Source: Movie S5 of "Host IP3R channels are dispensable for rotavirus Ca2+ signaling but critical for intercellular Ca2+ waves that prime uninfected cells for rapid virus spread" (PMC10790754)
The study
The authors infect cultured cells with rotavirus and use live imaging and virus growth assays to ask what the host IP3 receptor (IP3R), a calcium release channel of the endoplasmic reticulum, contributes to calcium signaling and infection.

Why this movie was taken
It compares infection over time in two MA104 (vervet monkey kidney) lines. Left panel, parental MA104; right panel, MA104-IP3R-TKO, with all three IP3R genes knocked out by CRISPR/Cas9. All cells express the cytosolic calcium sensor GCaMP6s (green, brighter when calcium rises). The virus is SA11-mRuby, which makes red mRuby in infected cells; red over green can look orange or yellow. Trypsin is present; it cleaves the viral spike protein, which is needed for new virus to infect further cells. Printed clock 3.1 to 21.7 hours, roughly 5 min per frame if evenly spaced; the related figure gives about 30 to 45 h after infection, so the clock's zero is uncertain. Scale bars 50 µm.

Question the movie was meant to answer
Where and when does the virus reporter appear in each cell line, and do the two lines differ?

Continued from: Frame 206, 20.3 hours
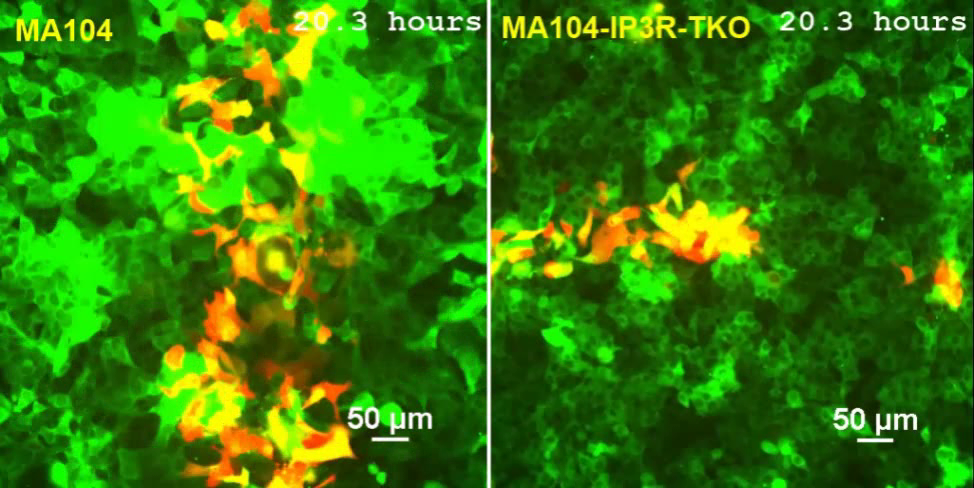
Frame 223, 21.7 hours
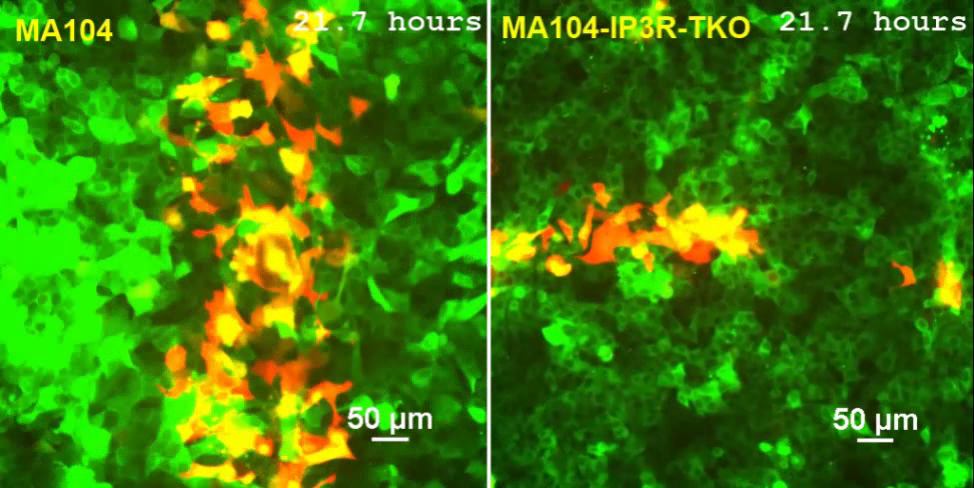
Parental cells produce their largest calcium response at 20.4 hours, when GCaMP6s is high across about half the field, in the infected strip and both flanks; it breaks into patches within about five minutes and is nearly over by 20.7. Further waves follow at 20.9, 21.1 and 21.6, still from shifting territories. Cells on one flank fall quiet at 21.2 and, after smaller patches, fire at 21.7 over about 250 by 520 µm. Before that wave, two isolated cells there show faint mRuby; one lies within the unexplained 20.3-hour patch, supporting a pre-reporter source. On the opposite flank, mRuby strengthens in several cells that the 20.3-hour wave covered, so some responders were probably already infected then. Infected cells around the round, lifted area brighten from 21.2, suggesting continued calcium release. The mRuby-positive area grows by about a fifth.

In the knockout, two or so infected cells beside the central focus show high GCaMP6s at 20.6, then lose mRuby and disappear by 21.2, probably by lysis or detachment, without a neighbour response. The foci otherwise barely extend, gaining about a tenth in area. IP3R is thus dispensable for viral expression and local spread, but apparently needed for the recurring wide waves; the larger parental infection fits waves aiding spread, though one field per line cannot establish it.

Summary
Rotavirus-infected MA104 cells apparently use their neighbours' IP3 receptors to spread a calcium signal. Known work supplies the mechanism: NSP4 leaks ER calcium (PMC5335360), and ADP from infected cells acts on P2Y1 of uninfected neighbours (PMC7891116), which would open their IP3R. In the parental sheet, patches of mRuby-negative cells flared around single mRuby-positive cells from 4.3 hours. The waves recurred in separate bursts, mostly cleared within one sampling step, and grew: about 400 µm across by 5.6 hours, 520 at 10.9, 580 at 14.8, the whole field's length at 17.2, and about half the field's area at 20.4. The first main source appeared to die or be extruded around 8 to 10 hours. A likely second round of infection expanded locally in both lines by 15.7 hours. Parental infection then formed a nearly continuous strip along the sheet by 19.2 hours, with waves on its flanks until the end. Infected knockout cells raised GCaMP6s, some before strong mRuby, yet no recurring wave appeared; one patch about 100 µm across brightened for a single frame at 19.9 hours, around debris. Infection still advanced between nearby cells and slowed after about 20 hours.

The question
The movie answers this partly. Isolated mRuby-positive cells appear in both lines within the first few hours (3.1 to 5.4), some of which are later lost, so early onset does not clearly differ. At 15.7 hours the parental sheet has a lower focus, one bright upper cell and faint cells beside it, while the knockout has central and edge clusters of similar total area. The parental mRuby-positive area overtakes the knockout's at about 16 to 17 hours and lies scattered along nearly the sheet's full length by 17.3. At 21.7 it forms a dense strip, against a smaller knockout band from one edge to the centre plus an opposite-edge cluster, roughly a 2.5- to 2.8-fold difference in area. IP3R is therefore not required for infection; its loss accompanies less spread in the later rounds rather than a delayed start. One field per line, unknown starting dose and display scaling, and possible clonal differences prevent attributing that to IP3R.

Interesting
1. Waves reached far beyond the infected strip. At 21.7 hours a broad responding flank contains almost no mRuby, so a wave alone probably does not determine infection; local virus delivery may. Moderately sure, given reporter lag. Test: map wave exposure per cell against later mRuby, with ADP degraded by apyrase or P2Y1 blocked.

2. Infected cells occupied different calcium states. At 17.3 hours, after a wave, some kept mRuby with low GCaMP6s while others stayed high in both. This could reflect infection stage, store content or unequal sensor. Fairly sure of the pattern, unsure of the cause. Test: track single cells with a ratiometric cytosolic sensor and an ER calcium sensor.

3. Neighbours closed around the dying parental cell at 8.2 hours, and infected cells later ringed round, apparently lifted areas. This may be extrusion and fluid-filled doming, perhaps helping virus release. Low confidence. Test: confocal z-stacks with actin and death markers, plus myosin or ion-transport inhibitors.

